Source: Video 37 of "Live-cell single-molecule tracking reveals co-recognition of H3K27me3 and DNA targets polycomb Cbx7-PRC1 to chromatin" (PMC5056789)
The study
The authors track single molecules of Polycomb Cbx proteins in living mouse embryonic stem cells, using normal and mutated proteins and knockout cells, to study how these proteins interact with chromatin.

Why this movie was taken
It belongs to the residence-time series on Cbx7 variants. Wild-type (PGK12.1) cells stably express HaloTag-Cbx7ΔATL, a Cbx7 lacking amino acids 66-83, the AT-hook-like (ATL) motif, a short stretch rich in basic residues next to the chromodomain. Expression is at basal level, without doxycycline. The HaloTag is labelled sparsely with the dye JF549, shown in green; spots are individual labelled molecules. There is one panel and no marker for DNA or the nuclear edge. Inclined (HILO) illumination at low laser power was used, with 30 ms exposures separated by 170 ms dark time, so one frame every 0.2 s; 250 frames, printed clock 0.0 to 49.8 s. The dye can also bleach during imaging. Scale bar 2 µm.

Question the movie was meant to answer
How long do individual Cbx7 molecules without the ATL motif stay in place, and how do spots move, appear or disappear over time?

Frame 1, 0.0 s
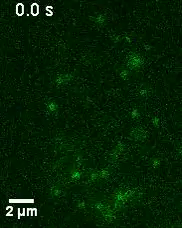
Cbx7 is a reader subunit of canonical PRC1, a complex that helps keep developmental genes silent in embryonic stem cells. From other work, its chromodomain recognises H3K27me3, the mark laid down by PRC2, the neighbouring basic ATL motif contacts DNA, and a C-terminal box joins Ring1B and the rest of PRC1. This variant lacks the ATL motif but keeps the other two parts, so the experiment asks how long Cbx7 can hold on to chromatin without that contact. Endogenous Cbx7 is presumably still present, unlabelled, and competing for sites.

At the start, perhaps fifteen to twenty labelled signals are scattered over roughly 10 by 16 µm, probably within one or more nuclei, though no marker shows an edge. Several molecules form compact spots, so they moved little during the 30 ms exposure, as expected if held on chromatin. A freely diffusing protein would probably smear into background in that time. Broader, hazier patches, notably toward the lower end, could be molecules out of focus, moving, or several close together, perhaps in Polycomb-rich regions. One frame cannot separate stable binding from a brief stop; persistence across the 0.2 s intervals will, with bleaching setting an upper limit on what can be seen.

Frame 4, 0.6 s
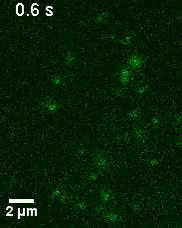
Cbx7ΔATL already separates into two behaviours: some molecules hold their place while others come and go between exposures. About ten spots, including the pair on the left flank, several along the right side and two near the lower left, stay within a few tenths of a micrometre across all four exposures, so losing the ATL motif does not abolish retention for at least 0.6 s. The remaining chromodomain and PRC1-joining C-terminal box probably provide that hold.

In the lower half, a bright compact spot is gone after 0.2 s, and another appears about 2 µm away for a single exposure. These are probably brief stops by molecules that then diffuse off or leave focus; bleaching could explain individual losses, but not the new arrivals. The identity of a molecule cannot be followed across such jumps.

The hazy patches also differ. The broad upper one persists in place, suggesting an out-of-focus bound molecule or a small cluster. At the lower end the lowest patch recurs within about 0.4 µm, so it may also be something held, while the haze just above it rearranges between exposures, favouring mobile molecules.

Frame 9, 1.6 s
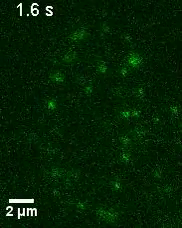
Cbx7ΔATL keeps two populations: molecules held at fixed sites, and a mobile pool that keeps sampling new ones. About ten sites, including the left-flank pair, the broad upper patch, the topmost spot, several right-side molecules and one near the lower edge, hold position through all exposures to 1.6 s, extending their hold well beyond the 0.6 s seen earlier. They make up roughly half the spots in an exposure, although fast molecules blur and are under-counted. The lower-left spot is faint by 1.6 s. One lower-right spot weakens and is lost after 1.2 s; unbinding, drift out of focus and bleaching are all possible.

Elsewhere, two compact spots in the lower half appear at 1.4 s and are gone at 1.6 s, when several others light up in new places. These stops, shorter than about 0.4 s, are probably failed or weak chromatin encounters. Continuing arrivals suggest bleaching has not yet depleted the pool noticeably.

The lowest haze keeps returning to the same micrometre-wide spot, so an out-of-focus bound molecule or local cluster is more likely there than freely mobile protein.

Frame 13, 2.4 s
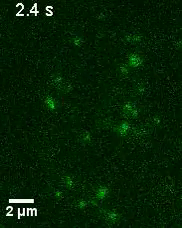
Cbx7ΔATL keeps a retained fraction while the mobile pool turns over around it. The bright upper-right molecule and its dim neighbour, the lower left-flank molecule, and fainter ones along the right side and near the lower edge stay at their sites in every exposure to 2.4 s. The chromodomain and PRC1 contacts probably supply this hold, although rapid rebinding at one Polycomb site would look the same.

Between them, a smear over 1 µm long appears at 1.8 s, either one molecule moving during the exposure or neighbours blurred together. Two compact spots lie near it at 2.0 s and are gone at 2.2 s, while a third molecule shows for one exposure only. Bright arrivals at 2.4 s show that labelled protein is still being resupplied.

A second molecule probably docks beside the left-flank one, whose signal is elongated from 2.2 s. The lower-left spot, nearly lost at 1.6 s, returned to its site, so that fading was not permanent release or bleaching, unless another molecule replaced it.

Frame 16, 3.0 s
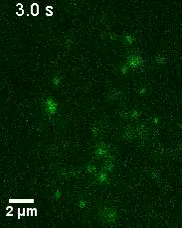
Cbx7ΔATL's bound and mobile fractions diverge further: the retained molecules outlast several rounds of visitors. The bright upper-right molecule and its dim neighbour, both left-flank sites, and compact spots on the right side and near the lower left keep their positions in every exposure to 3.0 s. By contrast, the two bright arrivals in the lower half at 2.4 s are gone at 2.6 s. Such abrupt loss fits short, weak chromatin contacts, although bleaching or leaving focus could end any one signal.

New molecules then enter the lower centre: one spot at 2.6 s, two at 2.8 s and about four by 3.0 s. Their positions change by roughly 0.5 µm or more between exposures, so they are probably mobile or replacing one another rather than settling.

The left-flank companion I described as docking now looks transient: a separate spot lies about 0.9 µm away at 2.6 s and 1.3 µm at 2.8 s, then is gone, while the original molecule stays.

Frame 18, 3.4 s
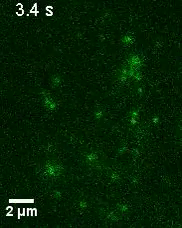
Cbx7ΔATL's mobile pool keeps probing the lower centre without settling, while retained molecules hold on. Four or five signals at 3.2 s give way to only two clear ones there at 3.4 s, each about 0.6 µm from its nearest predecessor, too far for ordinary jiggling of chromatin. These are probably mobile molecules or successive visitors. A bright arrival towards the lower left at 3.4 s lies nearly 2 µm from the held lower-left site and farther from any clear visitor of the exposure before, so it is new there; the next exposures must show whether it binds.

Both left-flank sites, the bright upper-right molecule, three right-side spots and two near the lower edge stay put to 3.4 s, supporting retention without the ATL motif. The topmost molecule dims a little at 3.2 s and is more than twice its usual brightness at 3.4 s, all at one site, so a second molecule probably overlapped it for that exposure. Such overlaps could hide one molecule replacing another.

Visitors appear within about 1 µm of the upper-right pair, beside one right-side spot and along the left flank. This could reflect locally dense Polycomb sites, but chance proximity is equally possible.

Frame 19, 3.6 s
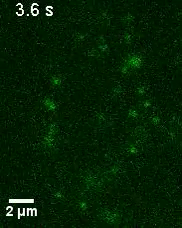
Cbx7ΔATL's mobile pool turns over again, and the bright arrival towards the lower left turns out to have been a brief visitor. Its site is empty at 3.6 s, so whatever held it was probably a weak or unproductive chromatin contact, although bleaching would look the same. A diffuse, elongated signal over 1 µm long now lies about 2.4 µm away, below the left-flank pair. It could be moving protein or two blurred molecules, and it cannot be identified as the lost one.

The lower-centre spot also gives way to haze, and one right-side molecule loses its close companion while a new spot appears a little over 1 µm away.

Against this turnover, both left-flank sites, the upper-right molecule and its dim neighbour, three right-side spots and two near the lower edge keep their places. The smear beneath the upper-right pair largely clears without displacing them, which suggests those visitors were not part of a stable cluster. The topmost molecule falls back to its usual brightness at the same site, as expected if an overlapping visitor left and the held molecule stayed.

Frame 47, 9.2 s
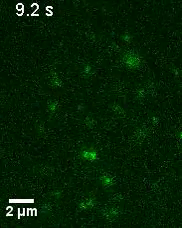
Cbx7ΔATL now shows longer holds and the first clear losses from the retained set. The bright upper-right signal, the spot above it, both left-flank sites, two right-side spots and those near the lower edge are still at their places at 9.2 s. The brighter ones are present in essentially every 0.2 s exposure, so loss of the ATL motif does not prevent site occupancy lasting over 9 s, and any replacement must have been quick.

One right-side molecule, steady until 5.6 s, is gone from 5.8 s onward, and the upper-right signal's dim neighbour is last seen at 8.2 s. The right-side loss, nearly complete within one or two exposures, fits a single molecule ending by release or bleaching better than slow focus drift, but those two causes look alike.

The mobile pool still delivers visitors: a group near the lower left at 4.6 s is gone by 5.4 s except at the long-held site. The lower centre, nearly empty at 7.4 s, gains a bright double signal and a compact spot by 9.2 s. The double signal is probably two neighbouring molecules or one moving during the exposure.

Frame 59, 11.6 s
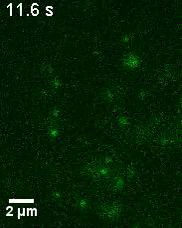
Cbx7ΔATL's retained set holds through 11.6 s, with one probable loss. The topmost molecule, the bright upper-right signal, the upper left-flank site, two right-side sites and two compact sites near the lower edge keep their positions, extending retention without the ATL motif past 11 s, unless replacement refilled a site. The lower left-flank molecule is steady to 11.0 s, barely visible at 11.2 s and gone at 11.4 s. Such an abrupt end fits release or bleaching of one molecule. At 11.6 s a weak signal lies about 0.5 µm away, and a brighter arrival lies about 2 µm off.

A newcomer settles between the centre and the right side. It is faint at 9.6 s, then stays within about 0.3 µm to 11.4 s, probably making a productive chromatin contact.

In the lower centre, the double signal resolves into two spots at 9.6 s, and contacts of intermediate length follow. One molecule stays within about 0.2 µm from 9.6 to 10.6 s, and a brighter one about 1.4 µm away holds from 10.2 to 11.2 s. Other spots around them last one or two exposures, so brief sampling and holds of about a second occur side by side.

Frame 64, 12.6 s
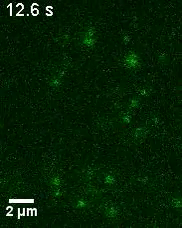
Cbx7ΔATL's bound set survives another second while the mobile pool passes through the lower half in a burst. The topmost molecule, the bright upper-right signal, the upper left-flank site, a right-side site and both compact sites near the lower edge keep their places in every exposure to 12.6 s. The lowest haze also stays put and tightens, favouring a fixed molecule or small cluster.

In the lower half, three visitors at 12.0 s become about five at 12.2 s, rearranged by 12.4 s, too quickly for stable binding. The lower left-flank site stays empty, and the bright arrival about 2 µm from it is gone at 11.8 s.

A molecule in the upper centre, faint at 11.8 s, stays within about 0.5 µm from 12.0 s and brightens by 12.6 s, either by coming into focus or with a second molecule joining it.

The newcomer between the centre and the right side seems to leave its site after about 2 s. The signal lies about 0.5 µm away at 11.8 s and a micrometre from the old site at 12.2 s, then is gone. A faint companion that lights up at 12.2 s within about 0.5 µm of the old site stays there to 12.6 s, so another molecule was probably captured nearby.

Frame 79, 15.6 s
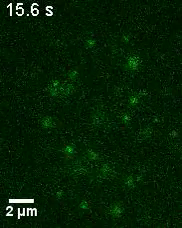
Cbx7ΔATL's bound set again outlasts the mobile pool. The topmost molecule (dimming at times), the bright upper-right signal, the upper left-flank site, a right-side site and both compact lower-edge sites remain at 15.6 s, extending occupancy without the ATL motif past 15 s. A faint spot at the far right also recurs in place, probably a bound molecule slightly out of focus.

The upper-centre molecule now looks bound: it loses its neighbour after 12.6 s but keeps its position through 15.6 s.

On the right side, the molecule captured at 12.2 s proves retained: it stays within about 0.2 µm in nearly every exposure to 15.6 s. A compact visitor a little over 1 µm above it at 12.6 s does not stay. At 15.6 s another spot lies within about 0.3 µm of that visitor's place, which could be a second capture at one site or chance. The held molecule above them fades around 15.6 s.

Lower-centre visits come in bursts: several at 14.6 s, almost none at 15.2 s, and several in new positions at 15.6 s. Such turnover fits brief chromatin sampling, with labelled protein still available.

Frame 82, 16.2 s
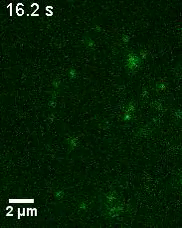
Cbx7ΔATL's burst in the lower centre ends within one 0.2 s interval, so those visits were mostly brief. The several signals at 15.6 s reduce to one at 15.8 s, over 1 µm from the earlier bright spot, and none is clear at 16.0 s. Another arrives at 16.2 s, about 0.7 µm from the 15.6 s bright spot, so no stable site is evident there. A central visitor lasts slightly longer: it appears at 15.8 s, lies about 0.4 µm away at 16.0 s and is gone by 16.2 s, perhaps one weakly held molecule moving or two successive visitors.

Two right-side molecules also part company. The lower stays within about 0.2 µm throughout, while the upper is lost by 15.8 s; release, bleaching or defocus could explain this.

The topmost, bright upper-right, upper-centre, upper left-flank and both compact lower-edge sites remain occupied in every exposure. A second left-flank signal, about 1.6 µm from the first, also recurs, suggesting retention there.

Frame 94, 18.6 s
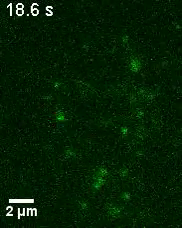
Cbx7ΔATL now loses several long-held molecules while gaining a new probable bound one. The upper-centre molecule fades by 17.8 s, and one nearer the left flank by 18.2 s. The left of the two compact lower-edge signals weakens from 16.6 s and is last seen in place at 17.8 s, after about 18 s of occupancy; a spot about 0.6 µm away at 18.2 s does not persist. The lower right-side molecule, captured near 12 s, is lost by 17.4 s. These losses set observed limits rather than binding times, because gradual dimming could be focus drift and bleaching also competes with release.

Just right of the lower centre, a molecule appears by 16.6 s and recurs within about 0.3 µm to 18.6 s. It lies well away from the lower-centre spots that came and went around 16 s, so a productive contact has formed beside an area of brief visits. Nearby, an elongated double signal appears at 18.6 s, probably two visitors.

The topmost, bright upper-right, upper left-flank and remaining compact lower-edge sites stay occupied beyond 18 s.

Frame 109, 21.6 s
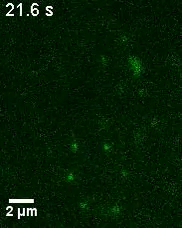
Cbx7ΔATL's weaker contacts turn over several times while a few sites stay occupied past 21 s. The elongated double signal in the lower centre, the bright lower left-flank spot and several compact right-side spots at 18.6 s are gone by 19.2 s. A fresh scatter at 19.6 s largely clears by 20.0 s, and three compact arrivals at 21.6 s lie over 1 µm from the visitors seen at 21.2 s. This favours brief chromatin sampling and shows that labelled protein is not exhausted.

One molecule just right of the lower centre recurs in place throughout, briefly stretching at 21.2 s, perhaps beside a visitor. The topmost site, a faint site below the upper-right signal and two lower-edge sites also recur.

The upper left-flank signal, steady since the start, wanders by about 0.5 µm between 19.6 and 20.0 s and is gone from 20.2 s. The molecule may have come loose and briefly rebound, or a visitor may have overlapped its end; bleaching or defocus could also finish it.

The upper-right signal, nearly round at 15 s, has lengthened by about 19–21 s. It is also about twice as wide as the single spots and several times as bright in total, so several molecules probably share that region. Its long occupancy should not be read as one molecule's residence time.

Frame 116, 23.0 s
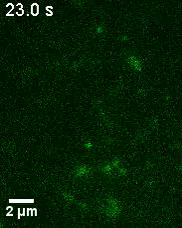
Cbx7ΔATL keeps probing the lower centre with mostly brief contacts, while a few sites stay occupied to 23.0 s. All three compact arrivals of 21.6 s are gone by 21.8 s, but at 22.2 s a spot lights up for one exposure within about 0.1 µm of the lowest of them, so that site may have been visited twice, or one molecule blinked. A new signal there lies about 0.7 µm away at 22.0 s and is not clear by 22.4 s, so it is probably one weakly held molecule moving or two successive visitors. Bright spots at 22.6 and 22.8 s are likewise not seen again at their positions, and by 23.0 s several new molecules appear together.

The molecule just right of the lower centre recurs within about 0.2 µm throughout, dimming at 22.4 s. At 23.0 s two signals lie within about 1.4 µm of it, perhaps on nearby Polycomb sites, though chance crowding is equally possible.

The topmost site, the faint site below the upper-right signal and both lower-edge sites also persist, the right-hand one broadening at 23.0 s. The upper-right signal stays elongated, as expected if its several molecules remain together.

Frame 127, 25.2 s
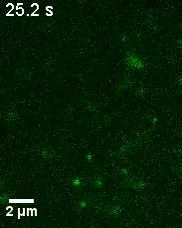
Cbx7ΔATL again clears most of its lower-centre visitors and then gains a probable new bound molecule. By 23.4 s only the right-hand member of the earlier trio is clear, and that site stays occupied to 25.2 s. Below it and to the left, an elongated signal, probably two neighbours or one molecule moving, appears by 23.8 s. It shortens by 24.0 s and then recurs within about 0.2 µm to 25.2 s, as if one partner left and the other made a productive contact. A fainter signal nearly 2 µm beside it recurs at 24.8 and 25.2 s.

A scatter of molecules between the upper-right and lower-centre sites at 23.8 s rearranges within 0.2 s and is mostly gone by 24.4 s, favouring brief sampling. One right-side site recurs in place throughout, suggesting retention.

The upper-right signal, the spot above it, the faint site below it and both lower-edge sites also remain occupied past 25 s, by retained molecules or by replacement. A dimmer neighbour near the top fades by 24.4 s; bleaching, defocus and release remain indistinguishable.

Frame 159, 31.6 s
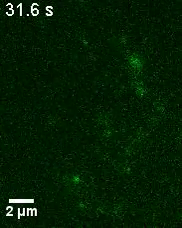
Cbx7ΔATL's probable new bound molecule in the lower centre proves long-lived: it stays within about 0.2 µm in every 0.2 s exposure to 31.6 s, so the site has been occupied for nearly 8 s without the ATL motif. A companion to its lower left at 30.6 s is gone by 31.6 s. With no empty exposure, one molecule is the simplest reading, though fast replacement cannot be excluded.

The older site just right of the lower centre also stays occupied, more dimly, now about 15 s after it was first filled. Other neighbours held less long. The molecule above the bright one and the fainter one beside it are gone by 26.2 s, and a bright visitor about 1.6 µm from both old positions is gone by 27.4 s. Central signals also rearrange by 0.5 µm or more, favouring brief sampling.

In the upper centre, a newcomer recurs in place from about 28 s to 31.6 s, probably bound. The topmost molecule's neighbour recurs from 26.2 to 29.4 s, then is lost to release, bleaching or defocus.

The topmost, upper-right and both lower-edge sites remain occupied, some dimly. The site below the upper-right signal brightens by 31.6 s, perhaps as another molecule arrives or comes into focus.

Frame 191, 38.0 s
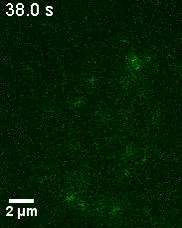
Cbx7ΔATL loses its best-followed lower-centre contact after nearly 14 s. That signal is present in every exposure to 37.6 s and is gone at 37.8 s, an abrupt end that fits release or bleaching of a single molecule better than slow defocus. It brightens and broadens at 34.8 s, then returns to a compact spot at the same place, probably because a second molecule briefly overlapped it. So one molecule may have held this long without the ATL motif, although replacement is possible.

About 1.4 µm away, a site lit for a single exposure at 32.6 s stays empty until 37.0 s, then is filled within about 0.3 µm in every exposure to 38.0 s. This could be a favoured site sampled once before a productive contact, though chance is equally possible. On the other side, signals lie 0.4–1.4 µm apart between views and are gone by 37.0 s, favouring mobile or successive visitors.

The upper-centre newcomer and the extra brightness below the upper-right signal are lost by 32.6 s. The topmost, upper-right, lower-edge and a dim lower-right site persist, some weakly.

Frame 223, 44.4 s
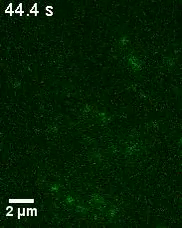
Cbx7ΔATL keeps the contact that filled at 37.0 s: the molecule near the lower left stays within about 0.2 µm in every exposure to 44.4 s, over 7 s of occupancy. It is now the brighter of the left-hand lower-edge pair, because its neighbour, occupied since the start of the movie, fades gradually and is only faintly detectable by 44.4 s. Such slow fading suggests focus drift or the bleaching of more than one molecule rather than one release.

The dim site just right of the lower centre is lost after 41.0 s, about 24 s after it was first filled. At 41.2 s only a signal about 0.9 µm away remains, and that is gone by 42.2 s, so release followed by a brief rebinding or a different visitor are both possible. The faint site below the upper-right signal also drops out around 42 s. A central newcomer, faint at 40.2 s, recurs within about 0.3 µm from 40.8 s and is dimmer by 44.4 s.

Visits elsewhere stay short. A bright spot near the lower edge at 40.2 s is absent by 41.2 s. A chain of signals about 3 µm long at 43.4 s is gone a second later; it is probably several molecules, since one would have to move implausibly fast to draw it in 30 ms.

The upper-right site remains occupied, and the topmost one is dim at times but clear at 44.4 s.

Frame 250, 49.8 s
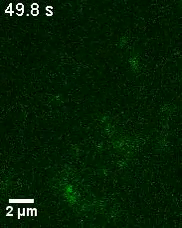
Cbx7ΔATL ends the movie with fewer occupied sites amid fewer brief visits. The lower-left molecule captured at 37.0 s is still in place at 49.8 s, nearly 13 s later, while its older lower-edge neighbour fades out after about 46 s. The central newcomer recurs within about 0.3 µm to 49.8 s, over 8 s of site occupancy, though it is lost or barely detectable around 46 s, so blinking, defocus or replacement could interrupt one molecule's stay. The upper-right site remains, much dimmer than at the start, and the topmost one flickers near the limit of detection.

From about 47 s another molecule joins the lower-left one, and two signals lie less than 1 µm apart to 49.8 s. Nearby Polycomb sites, or chance, could explain this.

A burst near the centre at 45.2 s and an elongated lower-centre haze at 47.2 s are both brief, while several molecules newly light up there at 49.8 s. Some labelled protein therefore remains available.

Losing the ATL motif does not abolish site retention here. Whether it shortens individual binding cannot be judged without matched normal Cbx7 and bleaching correction.

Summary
Cbx7, the chromatin-reading subunit of canonical PRC1, is known from other work to combine H3K27me3 recognition by its chromodomain, DNA contact involving the ATL motif and PRC1 joining by its C-terminal box. Without the ATL motif, Cbx7 here showed about a dozen held sites per exposure at first, roughly half the visible spots, and a mobile pool making brief visits. The first sites emptied one by one: a right-side molecule at 5.6 s, the lower left-flank one at 11.2 s, the left lower-edge one near 18 s and the upper left-flank one at 20.0 s. New contacts also formed: one right of the lower centre from 16.6 to 41.0 s, one in the lower centre from 23.8 to 37.6 s, one near the lower left from 37.0 s to the end and a central one, with interruptions, from 40.8 s. The upper-right and topmost sites recurred to the end, dimming, and one lower-edge site lasted from the start to about 46 s. Held spots per exposure roughly halved over the movie, and so did new brief visits, so bleaching or loss of focus probably contributes to the decline.

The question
The movie answers this partly. About nine in ten appearances last only one or two exposures (some are noise or blurred, diffusing molecules), such as the lower-left arrival at 3.4 s, gone at 3.6 s. Others hold position within about 0.2–0.3 µm for seconds; the clearest single molecule stayed in every exposure for nearly 14 s and then vanished within one. Spots mostly appear and vanish abruptly and some fade; few visibly travel, and jumps may join different molecules. In the normal Cbx7 movie of this series, counted the same way, held sites per exposure (about 12 early on) and sites lasting over 10 s (13, against 12 here) are similar, while the movie lacking both chromodomain and ATL has fewer (about 5, and 1). That fits the chromodomain providing much of the hold, but it is one field each, without bleaching correction. From other work, bleaching-corrected Cbx7 binding in these stem cells has a brief class near 1 s and a long class near 10 s (PMC5970213), and a slower-imaging study found stable Cbx7 binding to outlast the dye (PMC7873255). Whether losing ATL shortens residence needs many tracks and bleaching correction.

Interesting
1. The upper-right site probably holds several Cbx7ΔATL molecules. It is about twice as wide as the single spots, several times as bright in total, changes shape and loses more than half its signal gradually, whereas bright single spots end in one step. A Polycomb-rich domain is a natural explanation. Confidence is moderate; an out-of-focus group is possible. Co-imaging Ring1B or H3K27me3 and counting bleaching steps would test it.

2. Brief visits are denser in the lower centre, but their bursts (12.2, 15.6 and 23.0 s) look like chance: counts per exposure vary about as much as random arrivals would. The concentration could mark open territory or many weak sites, or just illumination and nuclear position. Confidence is low. DNA labelling and maps of visits in many cells would test this.

3. Left-flank sites empty by 20.2 s while visits continue, though visits also thin out. Bound molecules may bleach in place while unbleached mobile ones arrive from outside the illuminated layer. Confidence is moderate for the pattern, low for the cause. Longer dark intervals should prolong occupancy if bleaching dominates; focus tracking would test drift.

